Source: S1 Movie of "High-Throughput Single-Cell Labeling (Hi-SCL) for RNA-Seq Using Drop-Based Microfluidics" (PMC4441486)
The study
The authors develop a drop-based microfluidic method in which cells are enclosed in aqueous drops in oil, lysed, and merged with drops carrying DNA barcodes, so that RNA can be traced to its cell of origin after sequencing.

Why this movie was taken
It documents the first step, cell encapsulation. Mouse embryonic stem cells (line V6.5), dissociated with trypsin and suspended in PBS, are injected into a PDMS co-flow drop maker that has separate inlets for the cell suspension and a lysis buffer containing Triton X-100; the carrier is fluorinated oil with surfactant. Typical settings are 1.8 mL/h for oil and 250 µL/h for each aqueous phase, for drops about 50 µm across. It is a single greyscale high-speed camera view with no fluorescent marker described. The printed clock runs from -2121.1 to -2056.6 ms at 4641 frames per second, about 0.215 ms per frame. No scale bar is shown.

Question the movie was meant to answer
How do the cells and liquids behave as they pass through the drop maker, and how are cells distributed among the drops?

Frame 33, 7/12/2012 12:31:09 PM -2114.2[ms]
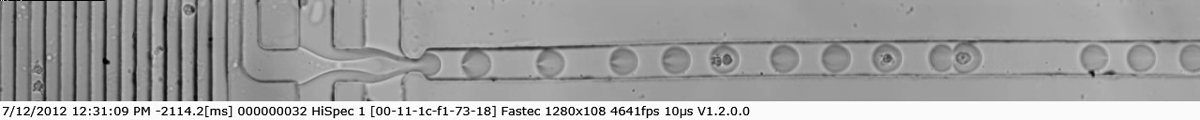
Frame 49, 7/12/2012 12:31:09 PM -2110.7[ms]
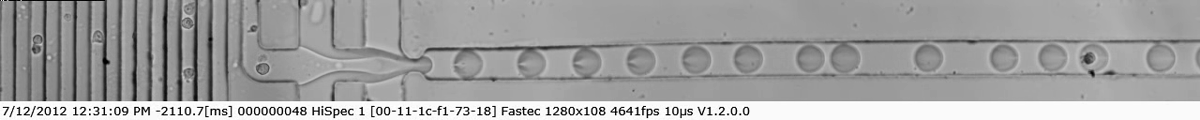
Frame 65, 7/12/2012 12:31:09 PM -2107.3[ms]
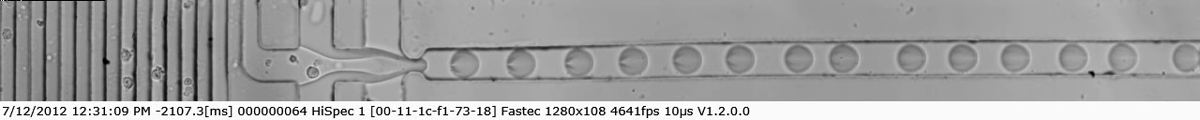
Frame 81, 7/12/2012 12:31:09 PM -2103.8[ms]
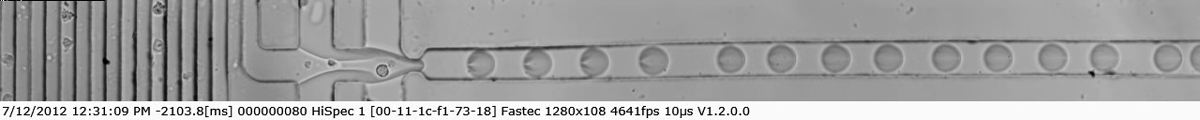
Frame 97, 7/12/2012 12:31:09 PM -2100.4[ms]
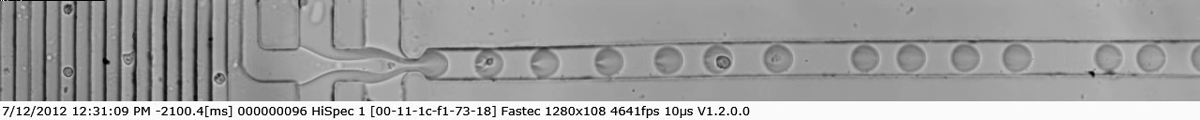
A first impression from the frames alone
A tiny body repeatedly accompanies new drops and falls behind: probable satellite droplets. The close-ups repeatedly show a small dark dot at the lower rear of new drops (for example frames 154, 231, 240, 248, 282, 289). It also appears in the oil gap behind drops that have moved further (frames 35, 97, 137, 223, 257). Its position changes between frames, so it is not the fixed wall notch, and its lag is larger behind more advanced drops, as expected for a small body in slow flow near the wall. The recurrence, including with cell-free drops, fits a satellite droplet shed at pinch-off better than cell debris. Neither the notes nor the background mentions it. If it is aqueous, it could carry small amounts of buffer or lysate between compartments, and some 'specks' called debris could be satellites. That identity and consequence are inference; each dot is only a few pixels wide.

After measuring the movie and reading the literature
Most new drops shed one tiny satellite droplet
At least 83 of 110 drops followed through this cell-encapsulating chip are trailed by a tiny body that slips off the lower rear of the drop and creeps along the lower wall at about 0.6 of the drop's speed, most probably the well-known satellite droplet left by pinch-off, although the pinch-off itself and the body's contents are not seen.

The first reader saw a tiny dark body at the lower rear of new drops and behind older ones, and proposed satellite droplets. The observation is confirmed and the identity is well supported but not proven: the final break-up of the neck is faster than the camera, nothing shows the bodies to be aqueous, and 27 of 110 drops have none detected.

The bodies are real and moving. With the fixed background removed, compact dots remain along the lower wall and practically none along the upper (2322 detections against 4). They advance 13-14 pixels per frame while drops advance 23-24, so they are neither wall marks nor objects inside drops. In frames 29-35 one rides the lower rear edge of a new drop, reaches the wall, slows and is left behind; the median offset grows from about 15 to 32 pixels.

They are tied to drops. Of 110 drops followed, 83 had a dot in the gap behind them, 82 of these exactly one. The mirrored upper-wall test gave none. The same windows applied to wrong frames gave 40-56, so the link is beyond chance, though chance windows are often occupied because dots are common. In the first stretch the dots crowd just behind the drop ahead and spread out later. By a rough texture split, drops with and without cells behave alike (12 of 16 and 30 of 38). Oil-borne debris would not keep step with drop production.

One measurement goes against a simple one-per-drop rule: counted in the open gaps, dots per drop fall from 0.76 to between 0.35 and 0.60 downstream. The count rises again further on, which points to missed detections, but some merging with drops cannot be excluded.

I put a satellite droplet at about 88%. Whether it comes from the neck or streams from the drop's rear, and why it takes the lower side, is untested. The second movie has small bodies in the oil too, but no drop maker in view, so shedding rests on one movie.

Consequences look small. A dot is at most about 5 micrometres, roughly a thousandth of a drop's volume, and it is shed within milliseconds whereas lysis is given 15 minutes. The authors do suspect a cell-density-independent source of background RNA and suggest wall fouling; satellites are not mentioned in the text, figures or supplement text examined. Satellites of about 3 micrometres beside 60-micrometre drops are already described in PMC10055132. The finding is correct, unreported for this movie, and ordinary.

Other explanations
(1) Fixed wall mark or compression artefact: <1%; survives background subtraction, moves, 0/110 in mirror. (2) Debris in the oil: about 5%; should be unlinked to drops, whereas real windows give 83/110 against 40-56/110 shuffled, and dots first appear packed behind the drop ahead. One-sidedness alone would not exclude it. (3) Debris in the aqueous feed expelled from drops: about 5%; specks inside drops do exist, but 30/38 drops without a visible cell have a dot, 82 of 83 exactly one, of fairly uniform darkness. (4) Drop-edge optics: about 1%; would keep drop speed, dots fall behind and persist in open oil. Neck satellite versus tip-streaming cannot be told apart here.

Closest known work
PMC10055132 (opened, passages; Kanno and Nisisako 2023): ~60 um main drops with ~3 um satellites, attributed to Plateau-Rayleigh break-up of the neck, and cites flow-focusing drop makers with ~61 um main and 1-30 um satellite droplets. Same: size ratio and formation with each break-up. Differs: step emulsification of acrylate monomer in water, no cells. PMC11278866 (abstract only): satellites 'an inherent byproduct of main droplets'. Left as new: only the count, one-sided path and speed in this particular cell-encapsulation movie. My searches covered titles and abstracts only.

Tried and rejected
Track linking of wall dots broke where drops pass over them (33 tracks of 8+ points); replaced by displacement histograms and per-drop windows. A darkest-pixel cell split called 79 of 122 drops cell-bearing and was dropped. Narrow fixed windows found dots behind only 57-59 of 122 and 74-75 of 119 drops, lower than the strict multi-frame test because release timing varies. The looser 101/110 is set aside for want of a shuffled control. Ensemble offsets of -43 to -55 px at drop x 464-512 are orifice or following drop, ignored. S2 dot speeds at half frame rate were ambiguous. 'Nearly every drop' was narrowed to 83 of 110.

